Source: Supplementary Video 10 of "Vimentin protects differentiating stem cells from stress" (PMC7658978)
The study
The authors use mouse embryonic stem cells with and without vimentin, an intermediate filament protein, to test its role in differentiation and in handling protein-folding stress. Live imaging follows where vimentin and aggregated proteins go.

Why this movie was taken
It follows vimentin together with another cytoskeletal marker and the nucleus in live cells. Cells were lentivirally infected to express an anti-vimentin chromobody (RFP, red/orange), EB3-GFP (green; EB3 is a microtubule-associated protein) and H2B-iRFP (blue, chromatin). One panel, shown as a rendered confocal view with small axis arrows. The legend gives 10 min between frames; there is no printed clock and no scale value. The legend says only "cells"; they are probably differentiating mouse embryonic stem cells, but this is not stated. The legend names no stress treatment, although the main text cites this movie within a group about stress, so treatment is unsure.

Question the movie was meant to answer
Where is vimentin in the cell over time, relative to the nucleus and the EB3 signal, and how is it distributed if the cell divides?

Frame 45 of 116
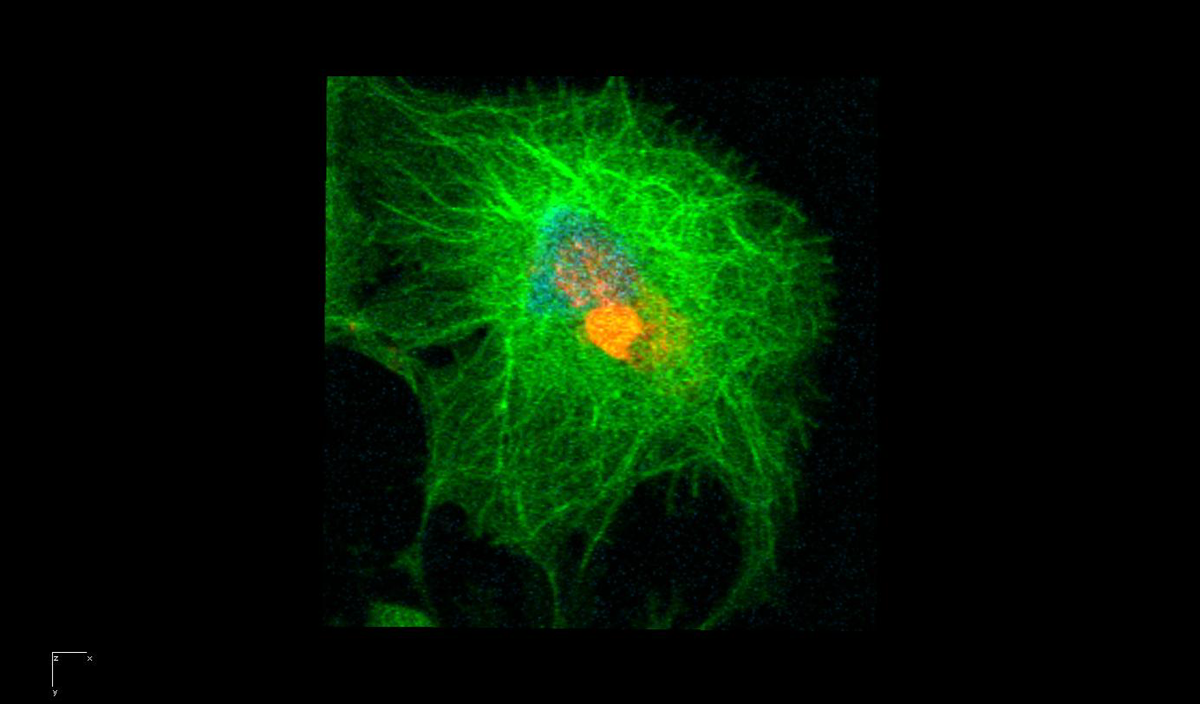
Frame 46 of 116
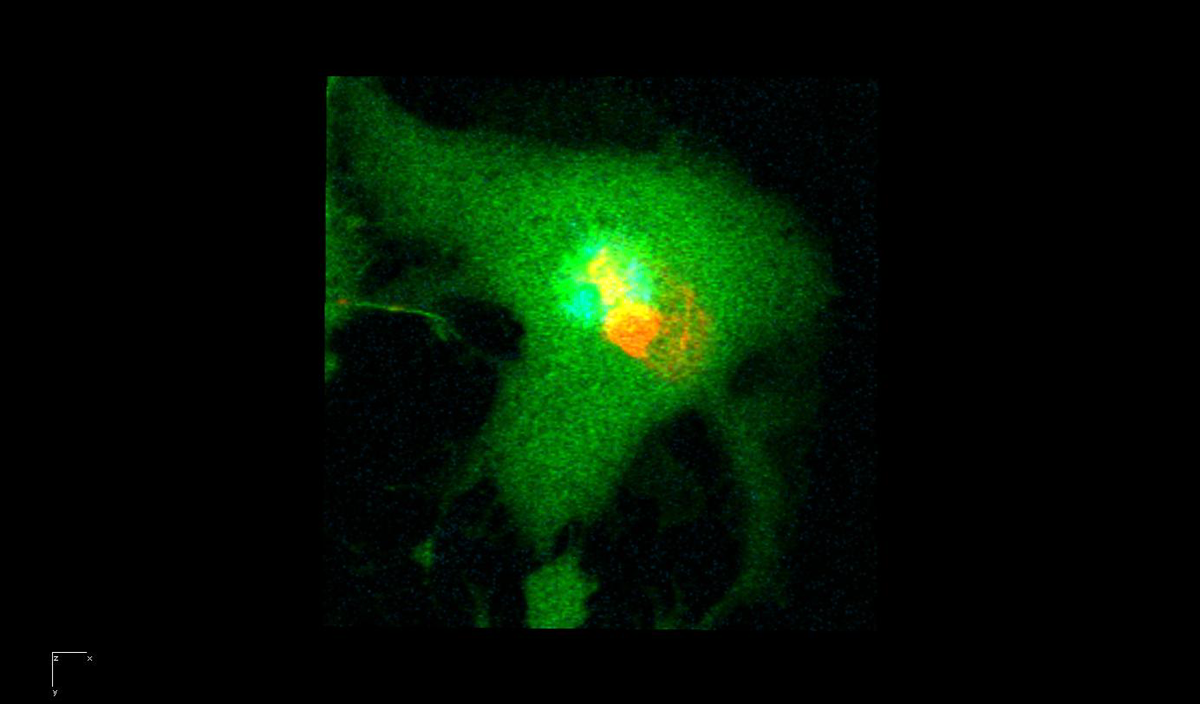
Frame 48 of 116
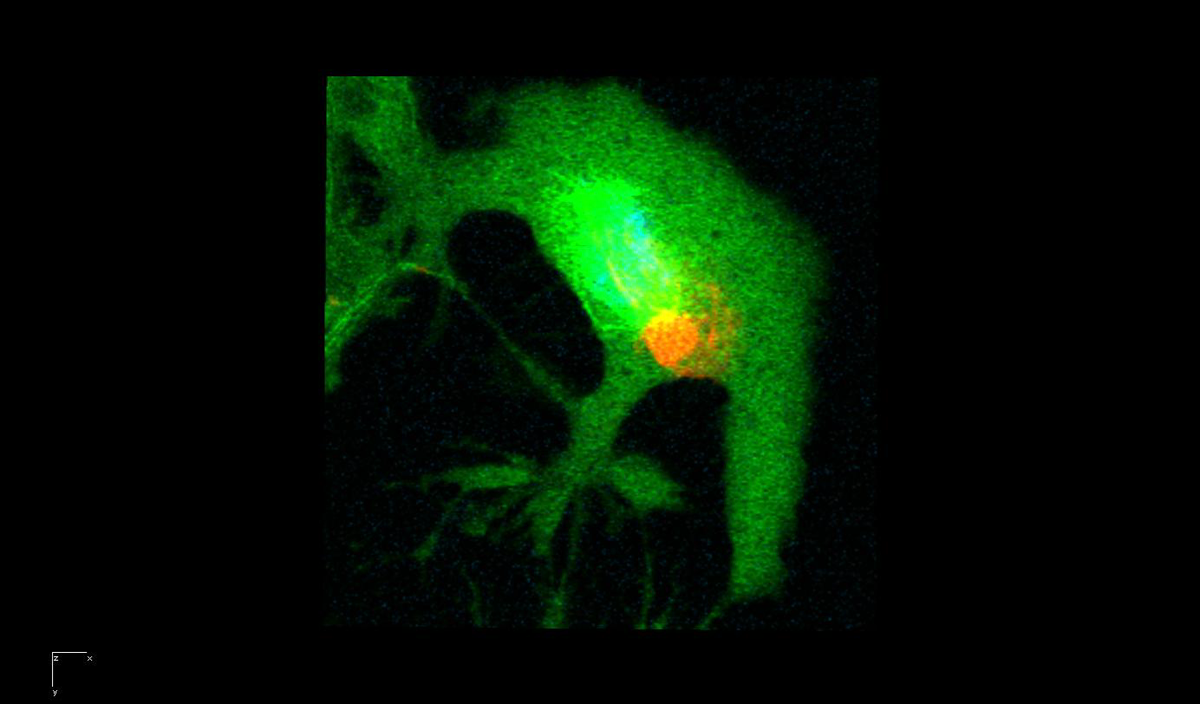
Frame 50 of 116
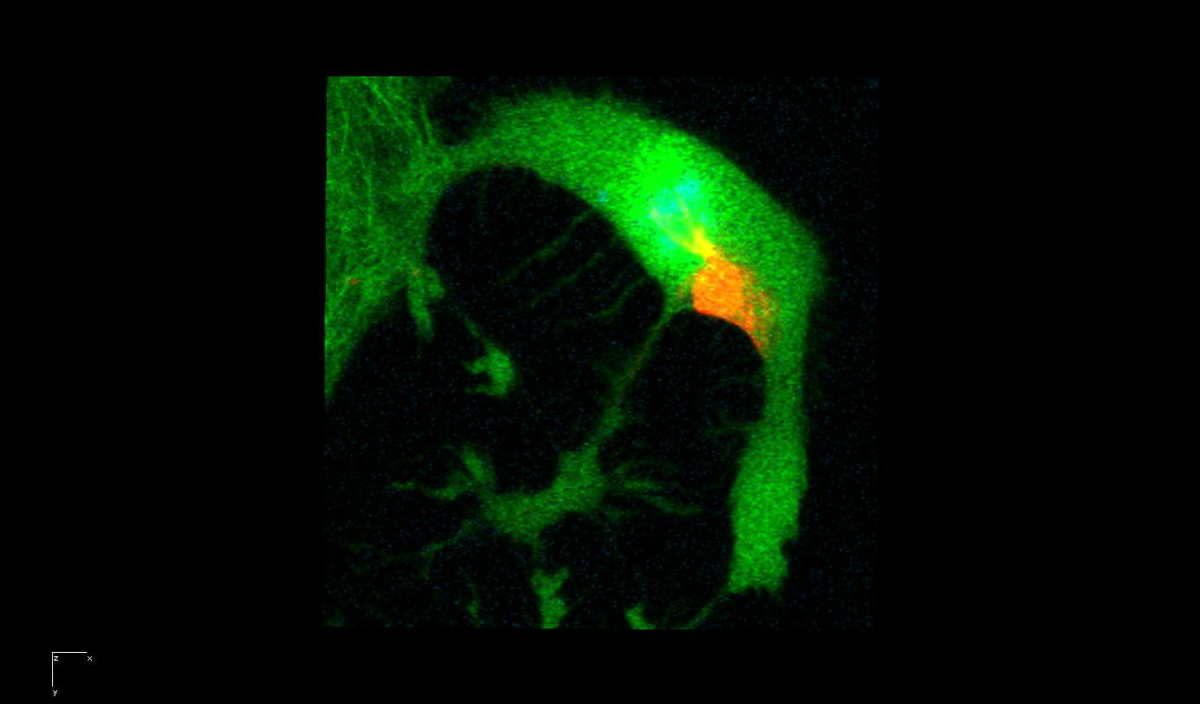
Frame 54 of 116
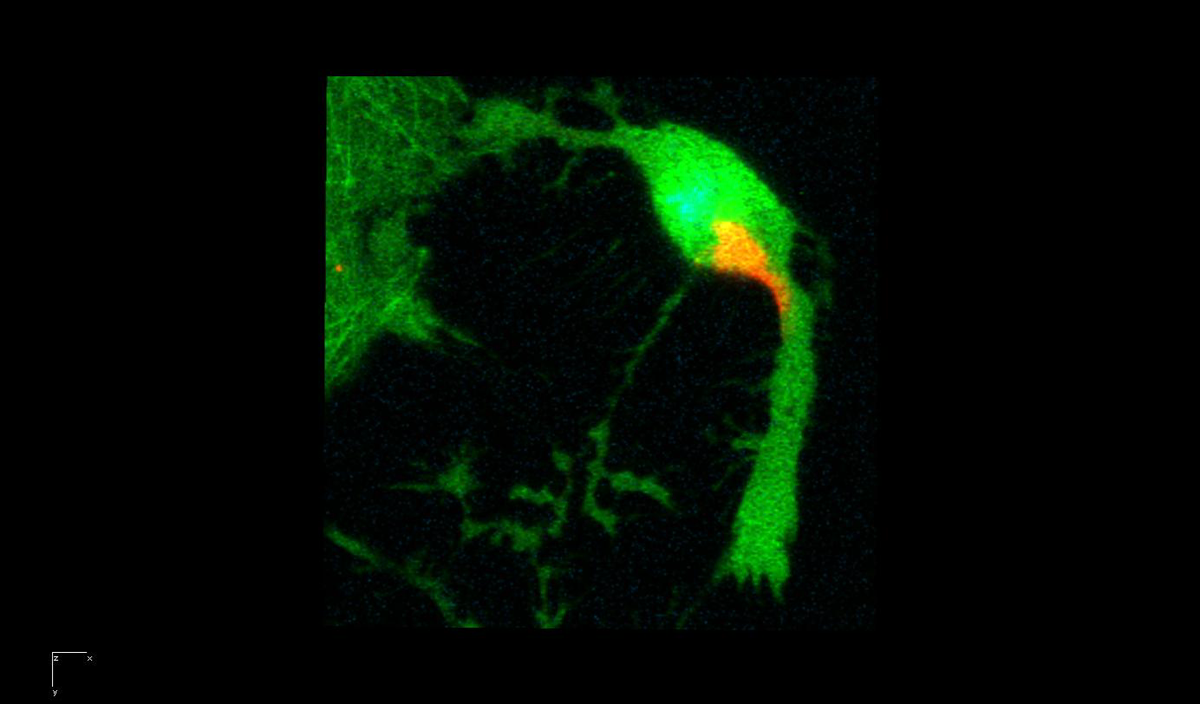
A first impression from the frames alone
Vimentin overlying the nucleus enters the chromatin area as strands, while the haze away from it stays out. Just before mitosis the nucleus sits under part of the vimentin haze. In frame 46 vimentin signal lies between separate H2B patches; it becomes a mesh, then lengthwise strands, then a V that converges on the body (frames 47-50). The haze on the far side of the body stays outside the array. Vimentin more commonly forms a cage around the spindle. The inference is that vimentin lying over or in folds of the nucleus is caught among chromosomes when the envelope opens, so the position of the rocking nucleus at that moment could decide how much vimentin enters the spindle. This could help explain the slow, faulty division. Projection may make strands above the chromatin look internal, and intense EB3 could bleed through.

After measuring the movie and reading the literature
Vimentin strands cross chromosomes briefly in early mitosis
In one dividing cell, vimentin that overlay the nucleus appeared for about an hour as strands across the chromosome area and then withdrew into a compact body, but the flat images cannot show whether the strands were among the chromosomes, and nothing here shows that they slow division.

Two needed tests are missing. Depth is lost in these flat renderings, so it cannot be shown that vimentin is among the chromosomes, and there are too few cells to link nuclear position with outcome. The available substitute, red avoiding H2B, came out negative at frames 46-49.

What is seen is one cell in one division. Before entry, vimentin covers about half the nuclear outline. At frame 46 the chromosomes have clumped and EB3 forms a bright array, and vimentin appears as a patch or mesh, then strands, then a V leading to the juxtanuclear body. Coverage falls from 0.65 at frame 47 to 0.13 at 51 and 0.03 at 52. EB3 bleed-through does not explain it, since saturated EB3-only areas are near background in red. The haze beyond the body stays out. The phrase 'between separate H2B patches' is not supported: correlations are -0.04 to 0.19 at 46-49, and vimentin is simply central before and after entry.

In Video 2, 3 of 5 inspected divisions keep overlying vimentin over the chromosomes, as a patch in one and a strand in two. In Video 1, 0 of 4 show comparable strands, though one has overlap and one a spot. The knockout division, 0 of 1, has only diffuse red and puncta, but its nucleus carries faint red, so not all nuclear red need be vimentin. Carry-over in projection is the best reading. Overlap before entry did not clearly set overlap afterwards: one Video 2 cell with 0.07-0.11 before reached 0.22 at the plate.

The link to slow division is weak. The strands have left by frame 52, but two chromatin masses separate only at about 63. Two Video 2 cells with overlap took about three and five frames, and the strandless knockout cell more than twenty. On the other side, one Video 2 cell with a short strand was still in mitosis after eight frames. These single cells neither prove nor exclude an effect.

The source paper reports retraction before metaphase and asymmetric inheritance, and its Fig. 2, Supplementary Fig. 1 and the legends do not describe these strands. Tailless vimentin, and wild-type vimentin after actin disruption, are already known to entangle chromosomes; a caged aggresome at one pole with normal mitosis is also known. What is left as new is small: overlay, strands and withdrawal in one cell. Z-sections of prometaphase cells, with overlap and duration scored in many cells, would decide it.

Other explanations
1. Strands lie above or below the chromosomes (projection or a collapsed cage): about 60%. For: Methods give 3D stacks with 0.5-1 µm steps, the same viewer prints z 1 µm and depth 13 µm in Video 4, and red does not avoid H2B. Against: by eye the strands and V follow the spindle area closely, which a cage could also do.
2. EB3-GFP bleed-through: <3%; saturated EB3-only areas are near background in red.
3. Free chromobody in the nucleus: <5% for the strands. Against: the knockout has no strands. For: the knockout nucleus does show slightly more red than cytoplasm (27 against 21, and 33 against 25) with a faint central signal, so some red over nuclei can arise without vimentin. Its puncta follow the synphilin-GFP channel at some frames (correlation up to 0.72), so that movie has possible crosstalk.
4. Transport along spindle microtubules: about 15%, compatible with the lead; untestable because EB3 is saturated.
5. Strands cause the slow division: about 7%. Against: strands are gone by 52 but two masses separate at about 63; two Video 2 cells with overlap took about 2-3 (121-123) and 5 (256-261) frames; the strandless knockout cell took about 21-24 frames (139/142-163). For: the Video 2 cell with a short strand at 336-341 was still in mitosis at 345, at least 8 frames, although the cell at 243-251 without much overlap took about 4. Cell shape, ploidy and phototoxicity were not tested.

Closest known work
PMC6744490 (Duarte 2019, passages opened): nearest. Tailless vimentin forms juxtanuclear bundles that entangle chromosomes, delay mitosis, give lagging chromosomes and asymmetric partition; wild-type vimentin bundles also entangle chromosomes after actin disruption. Same: juxtanuclear vimentin, vimentin over chromosomes, uneven inheritance. Differs: mutant or drug there; chromobody-labelled vimentin here, with treatment not stated. Left as new: only the overlay before entry and the withdrawal within an hour, in one cell.
PMC1750924 (passages opened): aggresome with vimentin cage at one spindle pole, asymmetric inheritance, normal mitosis. Same: body at one pole. Differs: no strands over chromosomes in the passages read.
PMC3861614 (search abstract only, not opened): vimentin lacking mitotic phosphorylation sites; aneuploidy and cytokinesis failure.

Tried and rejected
H2B exclusion by red, fine and coarse: not found at 46-49. Bleed-through: rejected. Free chromobody as the source of strands: rejected, though the knockout nucleus has faint red. Overlap before entry as predictor of overlap in mitosis: three Video 2 cells, no clear relation. Link to delay: mixed and mostly against. Failed or unused: pixel script import error; first views cropped off part of the nucleus and were redone; Video 2 segmentation at frame 121 failed (138 pixels); the 156-169 frames in a check were high-H2B interphase nuclei, not mitoses.

